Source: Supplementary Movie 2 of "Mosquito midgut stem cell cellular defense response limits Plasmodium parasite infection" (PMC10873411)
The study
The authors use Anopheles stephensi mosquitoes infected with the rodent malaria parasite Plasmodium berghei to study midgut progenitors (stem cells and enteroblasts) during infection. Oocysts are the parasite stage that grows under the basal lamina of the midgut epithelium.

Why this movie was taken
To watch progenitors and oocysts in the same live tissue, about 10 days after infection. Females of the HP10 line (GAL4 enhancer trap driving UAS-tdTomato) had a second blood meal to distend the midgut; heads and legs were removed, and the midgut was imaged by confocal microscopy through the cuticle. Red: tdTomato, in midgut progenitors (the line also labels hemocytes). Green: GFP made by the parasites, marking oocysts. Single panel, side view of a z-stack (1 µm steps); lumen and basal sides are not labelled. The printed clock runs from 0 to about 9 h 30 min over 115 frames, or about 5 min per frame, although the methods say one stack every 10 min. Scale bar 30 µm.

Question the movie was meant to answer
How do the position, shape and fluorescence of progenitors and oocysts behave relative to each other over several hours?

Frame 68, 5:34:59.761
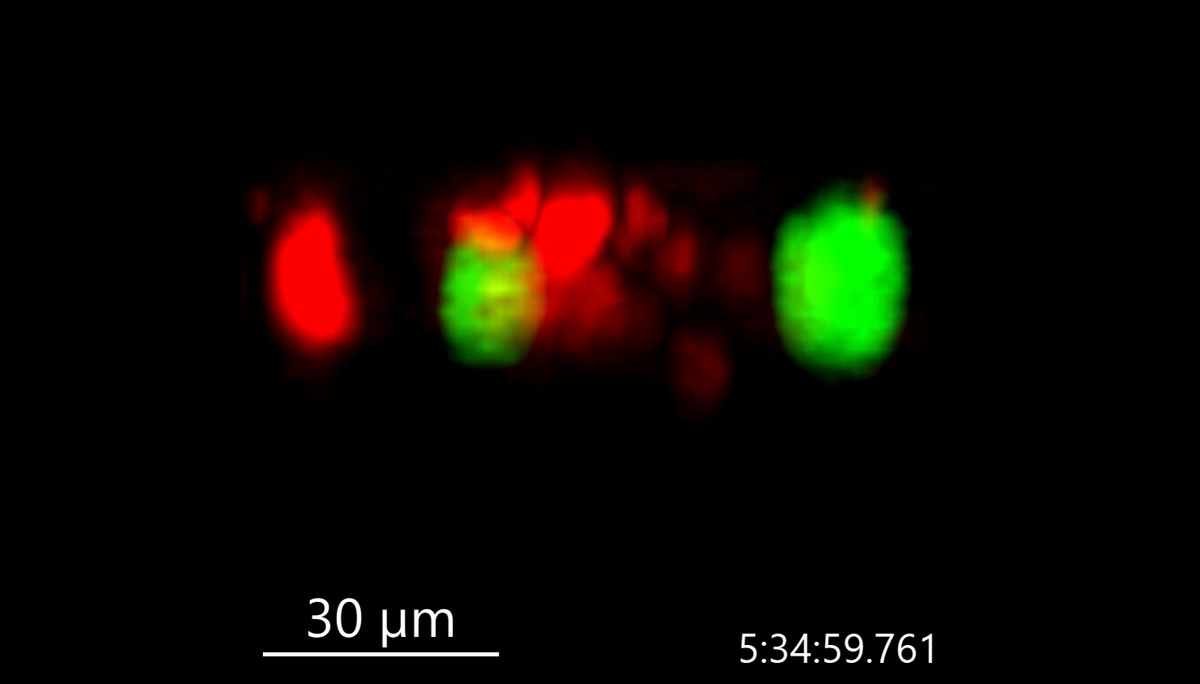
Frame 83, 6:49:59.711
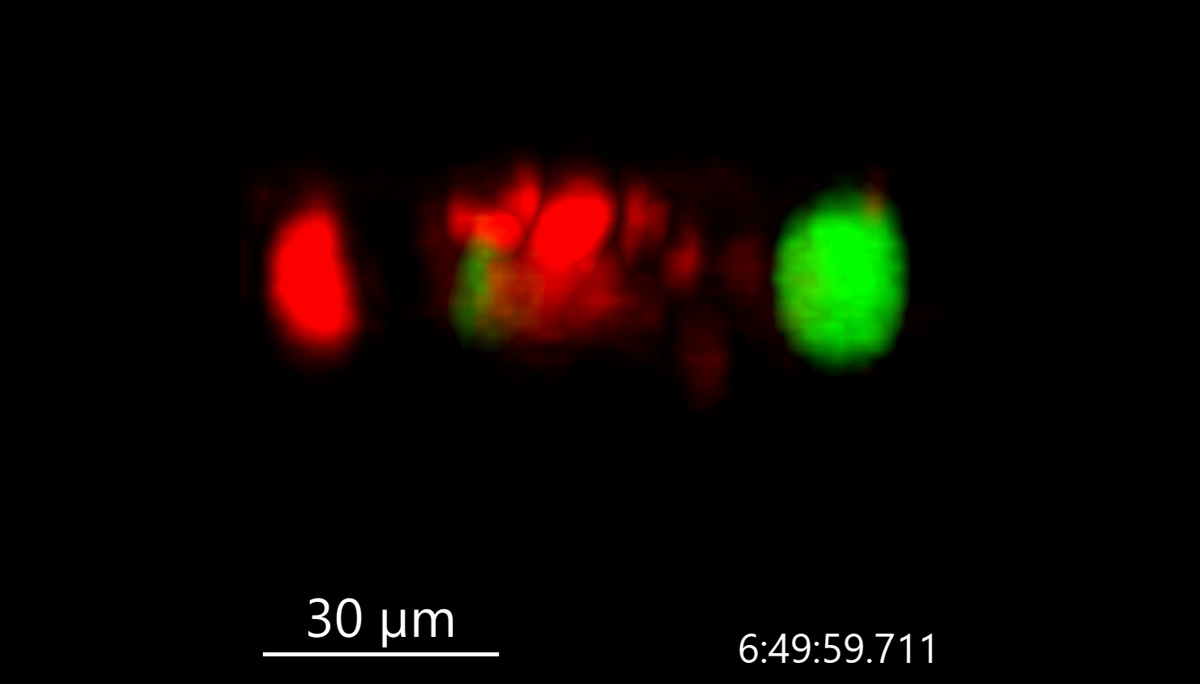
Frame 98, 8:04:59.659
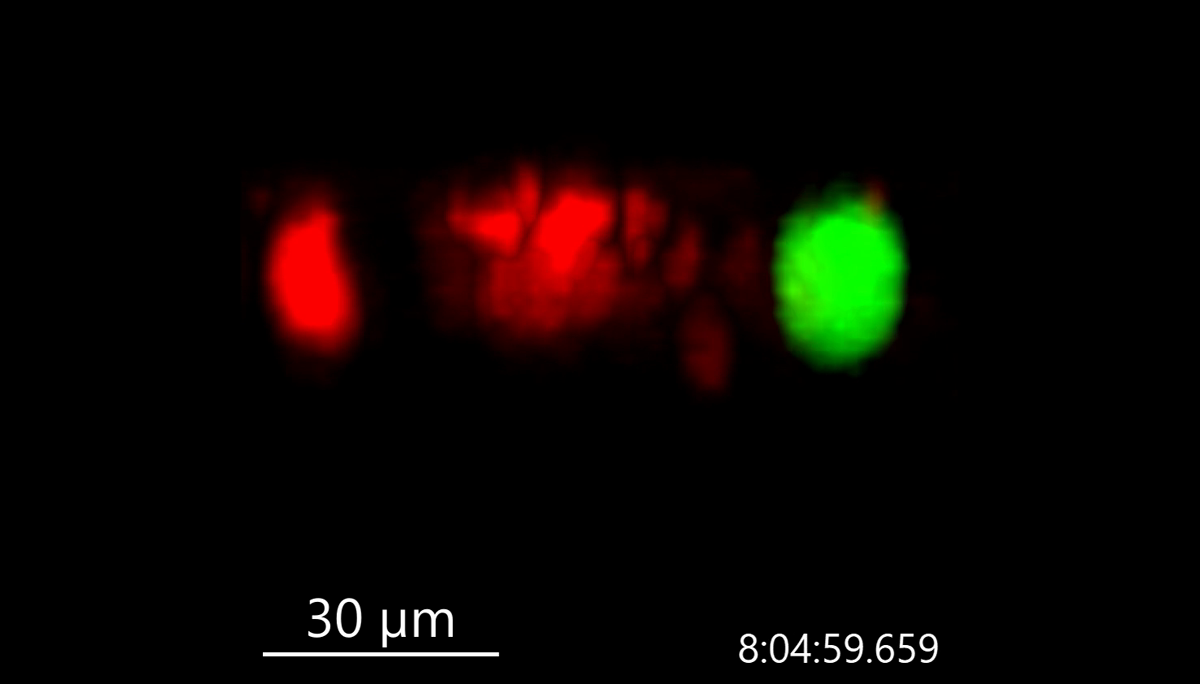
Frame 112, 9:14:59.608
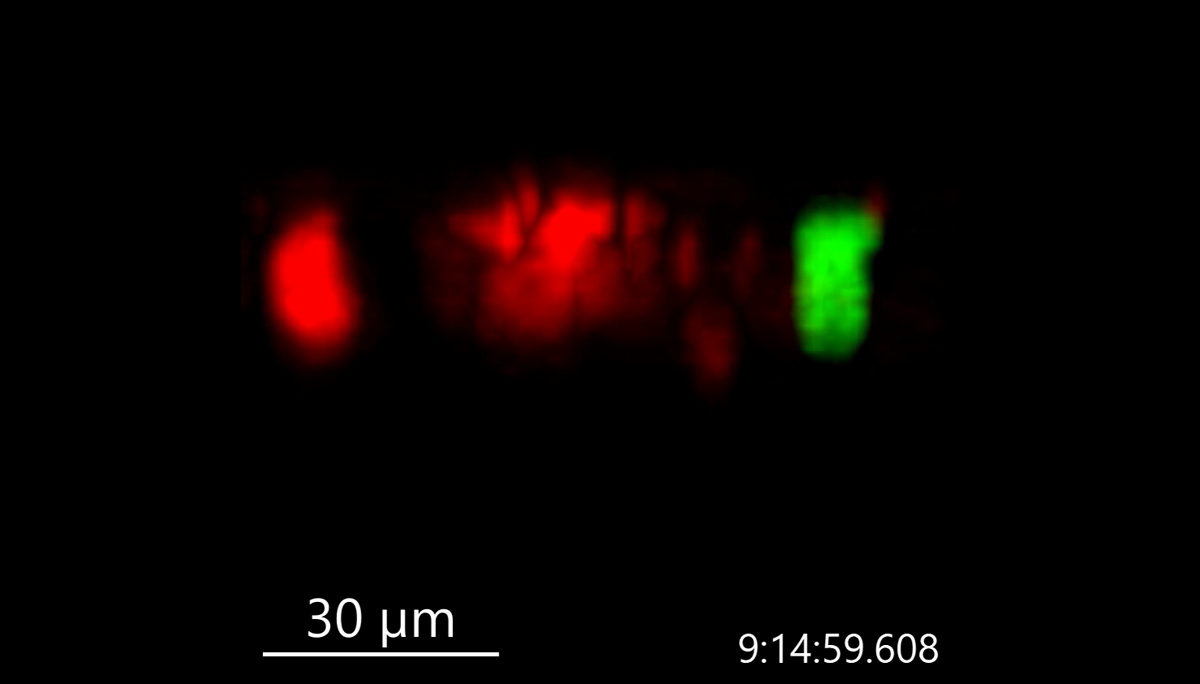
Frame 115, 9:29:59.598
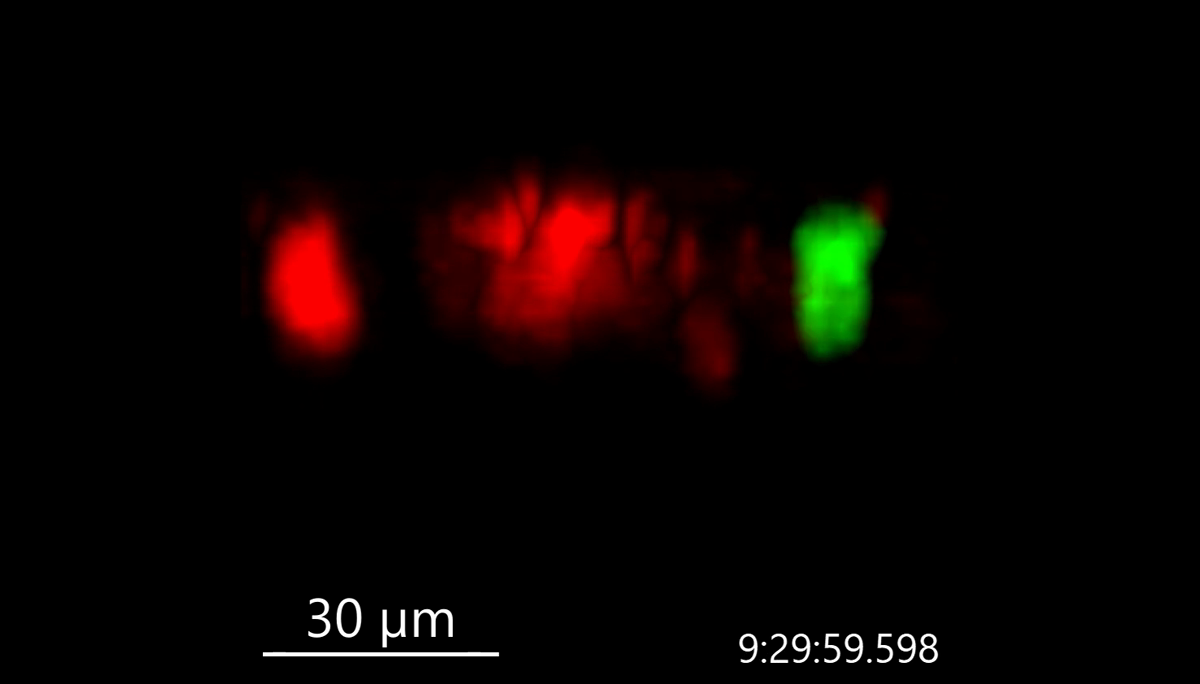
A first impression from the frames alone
Larger oocyst suddenly narrows into a column while keeping most of its height, then fades. Seen: a broad ovoid at 8:05 is a much narrower column at 8:20, of almost the same height and still intensely GFP-positive. It then becomes patchier and dimmer to the end. The tissue around it does not move, so a passing contraction or stage shift is unlikely. The smaller oocyst did the reverse, losing GFP while a faint full-width outline remained. Inference: rapid loss of fluid or turgor, lateral compression, or collapse of a cytoplasm that has come away from its capsule. The mode differs between oocysts, and this one has no bulky cap, so at least two routes to loss may exist.

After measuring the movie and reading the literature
Malaria oocyst abruptly collapses sideways, then fades
A malaria oocyst in a living mosquito gut loses about a third of its width in about 20 minutes of clock time while hardly changing height, then fades, and no labelled stem-like cell is seen moving into the space it leaves, although in one of the three oocysts seen to be lost such cells do.

What cannot be tested comes first: the movies carry no capsule or membrane label, the full stack is not available, and the top view is cropped away from this oocyst. Its mechanism is therefore inference.

What is seen is clear. The larger oocyst shrinks slowly for hours; then, from 8:05 to 8:25 on the clock, its median width falls by a third (115 to 77.5 px) and its height by 3%. The width loss is the same at every threshold (ratio 0.66-0.70), begins within one frame, and is far larger than any earlier four-frame change or any in two surviving oocysts. Tissue around it does not shift sideways. It then loses more GFP and height, so the column is a passing state.

Axial blur could hide a loss of height. Simulated spheres shrunk evenly lose 20-30% of their height at constant brightness, and at least 10% if they also brighten; the oocyst lost 3% at the same threshold, but 9% at high thresholds. Sideways collapse is thus likely, not proven.

The first reader suggested two routes to loss because the smaller oocyst seemed to do the reverse. That contrast weakens: all three oocysts seen to be lost, in two recordings, show a sudden step. But their shapes differ. Only the larger becomes a column; the Movie 4 target becomes a cone, and the smaller one's narrowing depends on threshold because it fades at once. I do not claim one uniform mode.

The authors propose that progenitors press on oocysts until they lyse. I measured red signal in the area each oocyst vacated. In the larger it stays dark (11.1 to 9.7 of 255). In the smaller it is already high and flat. In the Movie 4 target it jumps from 52.6 to 140.4 as GFP withdraws, which fits squeezing, or filling of free space; red had not been advancing beforehand. So one of three events counts against a general claim that progenitors stay put, and only one is clean evidence of collapse without them moving in. Even there, a small tdTomato spot touches the shoulder for hours, so contact may still be the trigger.

The best explanation is failure of a pressurised body: P. berghei capsules are flexible and fold when water is drawn out (PMC10721906). Meal, coverslip and long imaging are untested triggers.

The column is visible but unmarked in Fig. 4A. Capsule and membrane labels, unsaturated stacks and 1 min intervals, comparing oocysts with and without progenitor contact, would decide.

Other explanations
1. Bulk squeezing by labelled progenitors: about 15% for this oocyst. Against: vacated area stays dark. For: in Movie 4 red in the vacated area jumps 52.6 -> 140.4 (f57 -> f61), in step with GFP loss, so squeezing fits there; but red was falling, not advancing, before it (62.1 -> 52.6, f50 -> f57). In the smaller oocyst red was already there and is flat (side 116.1 -> 112.0, f76 -> f80; top 98.5 -> 99.1). Unlabelled cells could squeeze unseen.
2. Cytoplasm shrinking inside an intact capsule: a version of the main explanation, not separable without a capsule label.
3. Rotation, crop or stage shift: about 5%. Red field still, edge inside the rendered volume. A crop plane along the unseen axis could not be checked, as no full stack is available.
4. Even shrinkage plus axial blur: a rival for the shape, not for the loss. About 15%; see a check.
5. Threshold or bleaching: under 3% for the larger oocyst, but fading does inflate the narrowing of the smaller one.
6. Sporozoite egress: about 5%; none visible.
7. Imaging stress (second meal, coverslip, head and legs removed) is a possible trigger of the same collapse, untested.

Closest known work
PMC10873411 (source, opened): same movies; contact, deformation, lysis and GFP loss. It does not discuss this oocyst or measure the step.
PMC10721906 (opened, passages): nearest outside result. P. berghei capsules are flexible and pressurised, fold under hyper-osmotic shock, collapsed empty capsules occur, and capsules weaken to coverslip pressure from day 8. Dissected guts; no time course of one dying oocyst in the passages read.
PMC8546690 (opened, passages): second meal at day 4 allows TEP1-dependent lysis of immature P. berghei oocysts in An. gambiae; a meal at day 8 has no effect on numbers. A possible trigger, and evidence against it at a late stage.
PMC5262382 (opened, passages): filmed budding and bursting during sporozoite egress.
What is left as new: timing and shape of a live, unflagged oocyst collapse, with no labelled cell entering the vacated area.

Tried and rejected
- 'All lost oocysts lose one third of width at constant height': withdrawn. Smaller oocyst's median width ratio depends on threshold (0.76 to 0.26), its height falls to 0.86-0.90 at thresholds 30-110, and its GFP sum falls 59% in the step. Movie 4 target: median width 0.67-0.49, but bounding width 0.93 at threshold 30, a cone and not a column.
- 'Two routes to loss': not supported by these counts, not excluded.
- Top view of the larger oocyst: cropped out of Movie 1.
- Duplicate frames: none, and no odd/even pattern; the 5 or 10 min interval conflict stays open, so 20 min could be 40.
- GFP rise as a warning sign: +8% in larger, large in smaller, flat in the Movie 4 target just before the step; dropped.
- Movie 4 half-threshold width was cut by the search window and replaced.
- A check stopped on a script error and was redone in a check.

